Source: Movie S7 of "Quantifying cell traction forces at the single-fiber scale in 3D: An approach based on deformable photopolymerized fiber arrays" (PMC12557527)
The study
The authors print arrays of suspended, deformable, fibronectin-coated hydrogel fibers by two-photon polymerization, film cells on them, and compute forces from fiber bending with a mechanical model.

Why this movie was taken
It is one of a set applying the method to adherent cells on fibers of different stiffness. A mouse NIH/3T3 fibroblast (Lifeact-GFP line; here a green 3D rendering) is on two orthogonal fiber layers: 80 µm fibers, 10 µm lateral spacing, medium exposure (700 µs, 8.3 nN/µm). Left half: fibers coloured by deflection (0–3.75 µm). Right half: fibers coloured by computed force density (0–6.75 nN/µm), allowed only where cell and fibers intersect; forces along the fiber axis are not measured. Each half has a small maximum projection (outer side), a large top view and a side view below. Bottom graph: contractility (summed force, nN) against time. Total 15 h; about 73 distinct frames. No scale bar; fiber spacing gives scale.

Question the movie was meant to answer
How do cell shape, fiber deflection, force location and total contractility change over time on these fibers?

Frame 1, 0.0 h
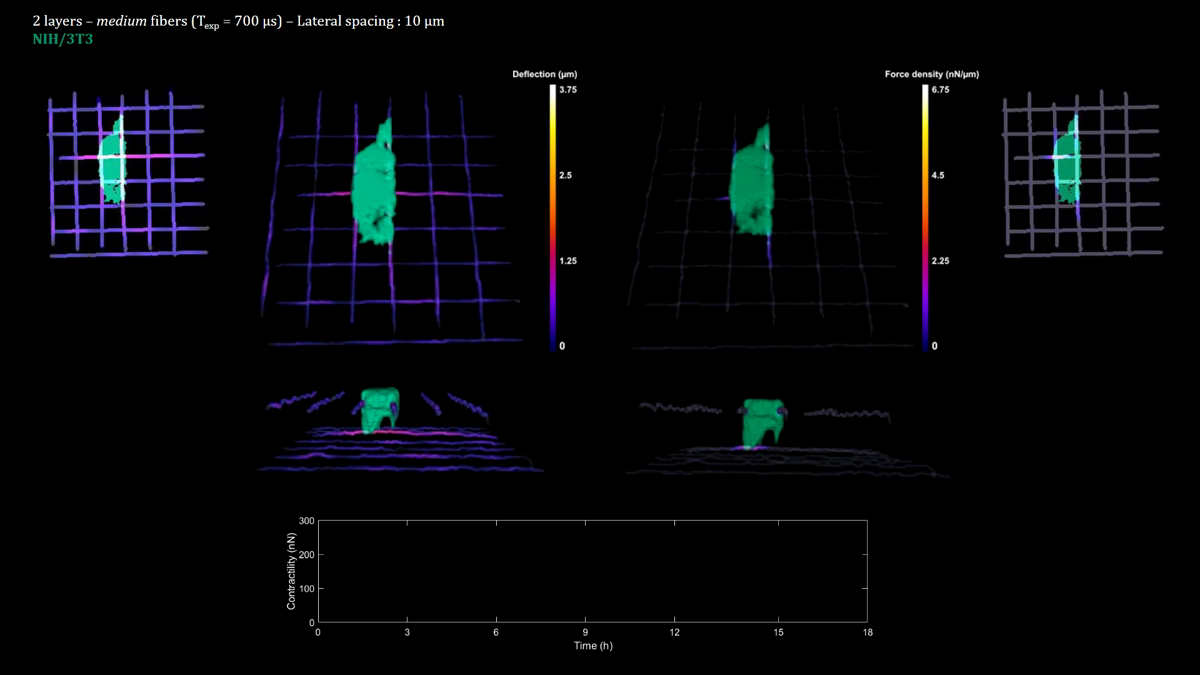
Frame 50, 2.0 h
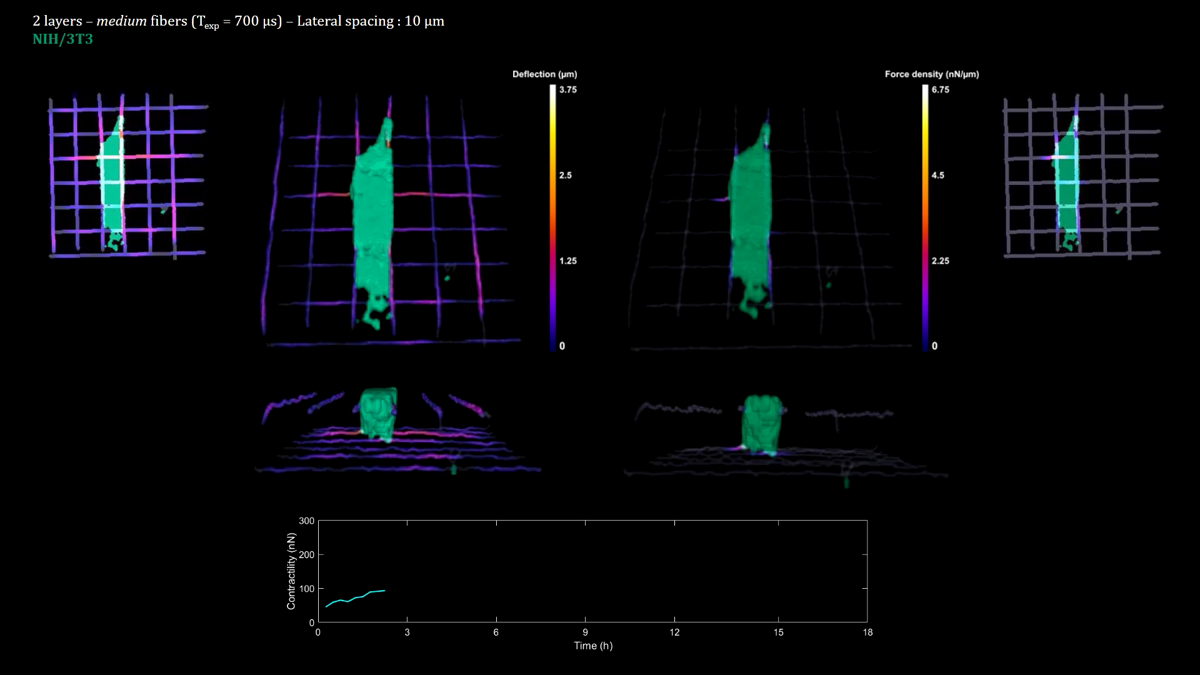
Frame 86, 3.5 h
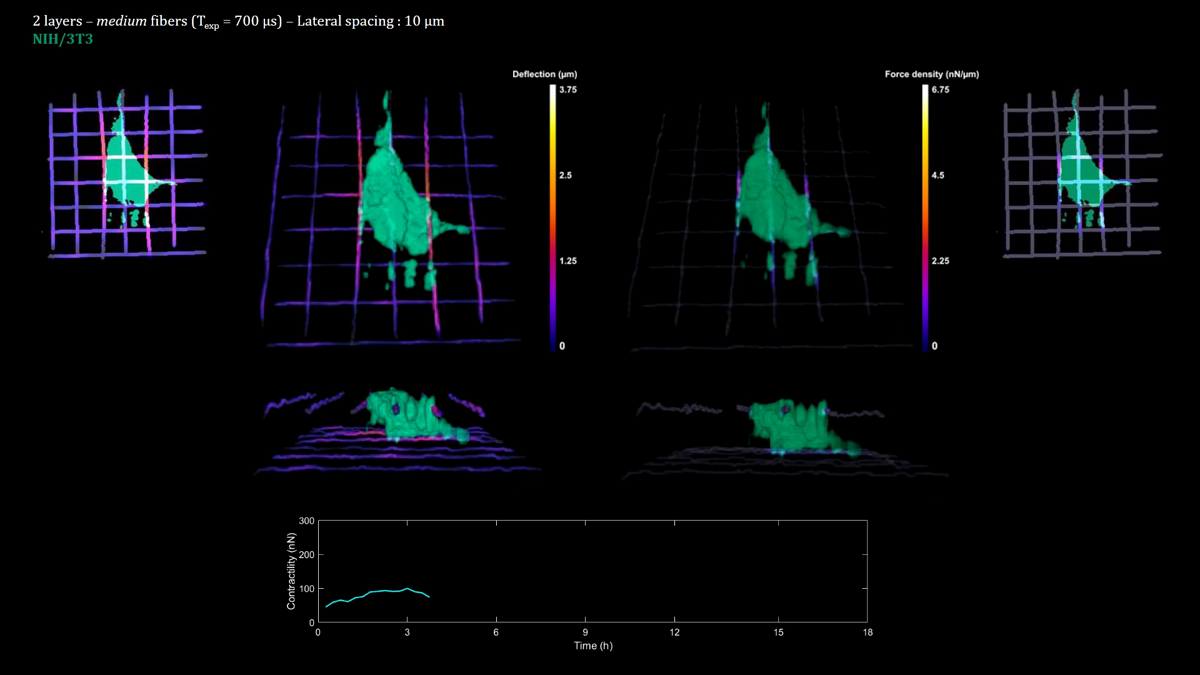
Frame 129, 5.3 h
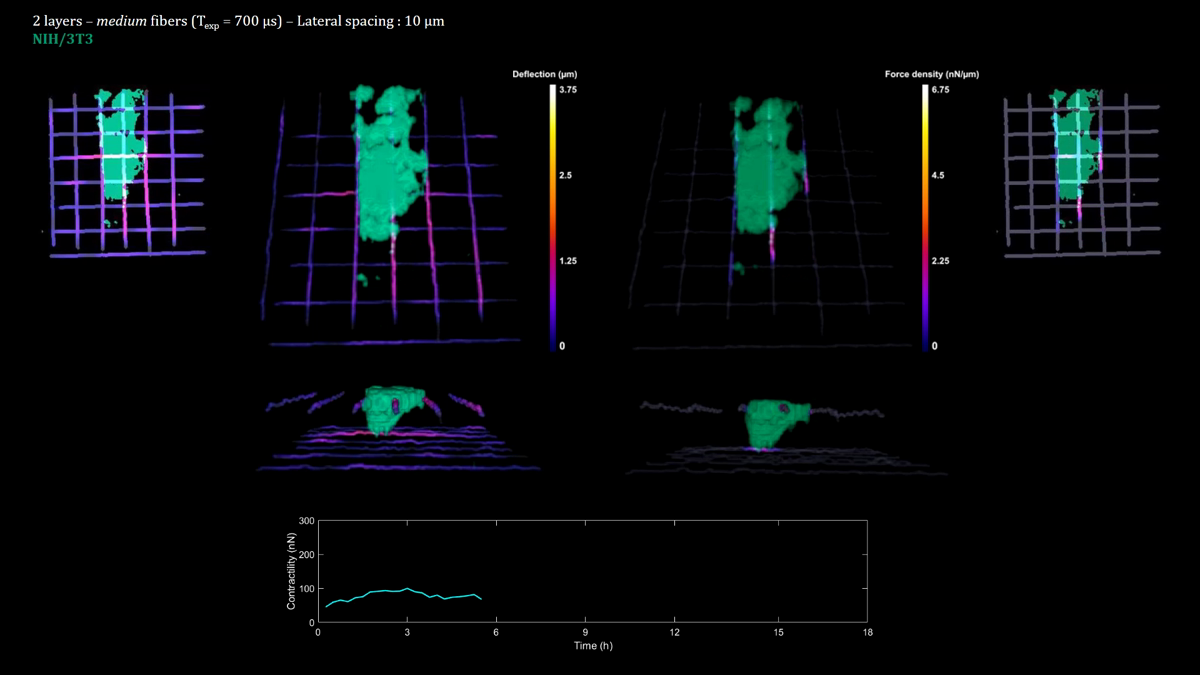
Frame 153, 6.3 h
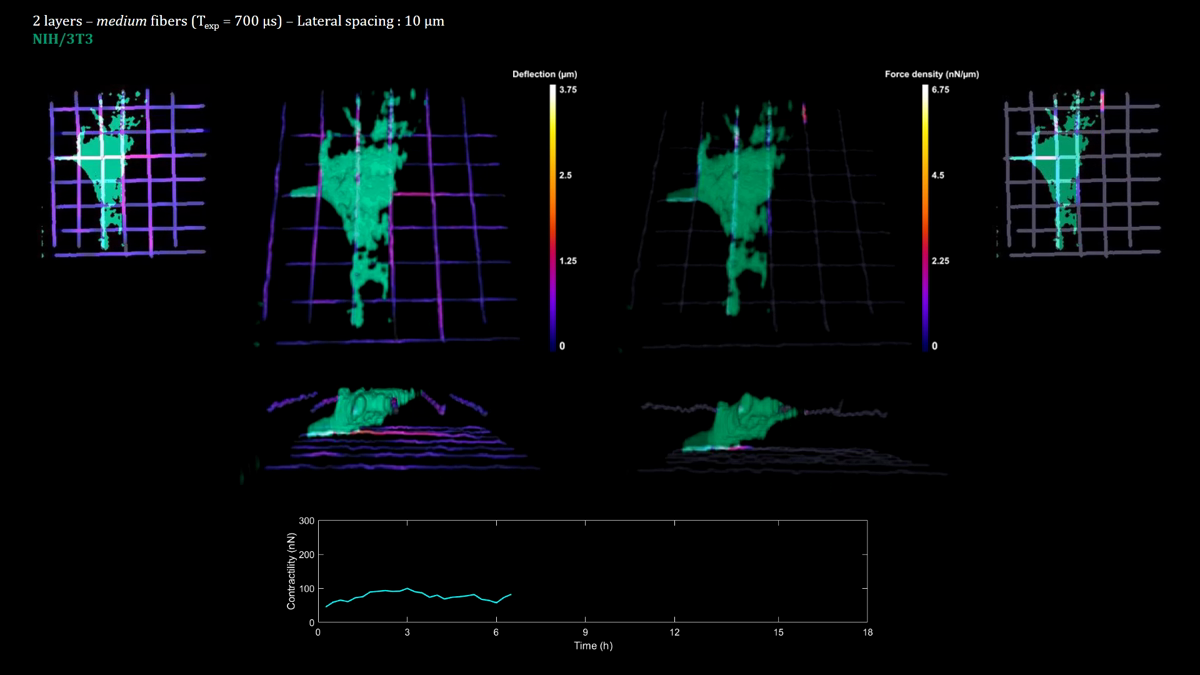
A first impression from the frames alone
The cell keeps returning to one lower fiber as its main lower anchor. The notes treat the bent lower fiber mostly episode by episode. Followed by its place in the grid, the same fiber appears to be the most or nearly the most bent lower fiber at about 0-2, 3, 5.3, 6.3, 10.3-12.2, 13.0, 13.5 and 15.0 h. It carries the process at 6.3 h, the hot spot at 11 h and the loaded corner at 15 h. It is nearly straight in between (about 7-8 and 12.8 h), so it probably recovers elastically and does not carry one permanent bend. Possible causes are a softer or higher-sitting fiber, richer fibronectin, matrix or adhesion remnants left by the cell (a local memory), or simply that the cell often sits nearby. The 11 h case argues against proximity alone: the body was two or more spacings away, yet an arm still loaded this fiber.

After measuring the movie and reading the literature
A fibroblast mostly bends one lower fiber
In one fibroblast followed for 15 hours, the same one of seven lower fibers was the most bent in 43 of 60 time points and sprang back in between, but a few long-lasting holds by chance could produce this and nothing shows that the cell remembers or prefers that fiber.

What cannot be tested here comes first: fiber height, stiffness and fibronectin are not in this rendering, so no cause for a preferred fiber can be shown. One idea I favoured, that fiber 3 is loaded because it lies at the cell's edge, came out against: it is inside the projected outline in 33 of 41 time points and at or beyond the edge in 8.

What is seen: the fibroblast sits mostly on the upper fibers and reaches the lower layer with few feet. In this one cell, fiber 3 is the most bent of seven lower fibers in 43 of 60 time points and has the most assigned force in 34 of 46. The grid stays in place, and fibers 1, 2 and 4 register when they are loaded. The bend is elastic: at 7-8 h fiber 3 looks like its neighbours, and its later bend points the other way.

The word 'returning' needs narrowing. Only one return, near 8.25 h, survives every threshold; those at 10 and 13 h depend on the rule. Between 8.5 and 10 h the force is mainly on fibers 1-2. The hold at 10.25-12.25 h is one event, and its contact is the tapered end of a cell mass reaching over fibers 4-7.

Is fiber 3 special? Overlap alone does not explain it: fiber 4 has equal overlap and leads three times. But once a foot is allowed to hold for hours, chance does much: some fiber reaches 43/60 in 6% of simulated runs with 2 h holds and 15-25% with 3-4 h holds; with 1 h holds, 0.25%. The first run in the movie lasts nearly 5 h.

Other movies: one lower fiber dominates in 3 of 5 (S6, S11, S12), not in S8 or S9; none shows clear return after long release.

I favour persistent holding plus chance re-encounter (60%). A physically different fiber stays open (22%); typical stiffness scatter of 11-20%, measured at other exposures, looks too small. Local memory (10%) has a precedent in epithelial footprints on flat tracks but is untested here. Protrusions bending a neighbour fiber, even in another layer, are known; what is left is one cell's hours-long history on one fiber.

The source passages, Figs. 1, 3 and 4, and supplement pages viewed do not follow fiber identity over time. Deciding needs raw fibronectin images, per-fiber stiffness and height after cell removal, and many cells.

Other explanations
1. Fiber 3 differs physically (softer, higher, or richer in fibronectin), about 22%. For: it wins with overlap matched and from inside the cell's outline; it also dominates S11 and S12, a possible position effect (but not S6, S8, S9). Against: unloaded it reads like its neighbours; drawn width 3.70 px within the others' 3.21-3.95 (segmented, weak); published stiffness SD about 11-20%, for other exposures. Decisive tests cannot be run.
2. Local memory (matrix or adhesion remnants), about 10%. For: load regained after about 1 h of release. Against: one robust return, no stain, fibers 1-2 carried the force in between.
3. Edge or tip loading as the whole cause, about 5%: against, 8 of 41 only.
4. Permanent bend or tracking artefact, about 2%: against, it recovers, sign changes, force panel agrees.
5. Overlap alone without persistence, about 1%: against.
The hidden axial force may exaggerate the contrast under any of these.

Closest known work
PMC7374753 (opened, passages), the nearest: fibroblasts on suspended fibers send lateral protrusions to a neighbouring fiber, including one in another layer, and bend it. Same: a local protrusion loads one neighbour fiber. Left as new: hours-long dominance of one fiber in one cell, with recovery in between.
PMC8257581 (opened, passages): MDCK cells deposit fibronectin/laminin footprints that guide later movement and raise force. Same: return to visited ground. Differs: epithelial cells on flat patterns, tested with conditioned substrates; here memory is untested.
PMC12557527 (opened): same movie, no fiber-by-fiber history.
PMC5809563 (not opened, abstract only): migration on nanofibers.

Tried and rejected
Edge-fiber explanation: tested and rejected as the whole cause. Ranking by in-plane bend alone: rejected; at 1 h the in-plane bend is small while the 3D colour is strong, so part is probably out of plane. First geometric measure (median profile) biased, replaced by a chord measure. Projected overlap is not true contact; force panel and side views used as a check. Earlier chance figure of 0.03 for two returns dropped, since the second return depends on the rule. Side note: at 11.5-11.75 h fiber 3 is still bent (about 0.75 µm mean mid-span) but gets no force, so the contractility drop after 11 h is probably partly lost mask overlap.

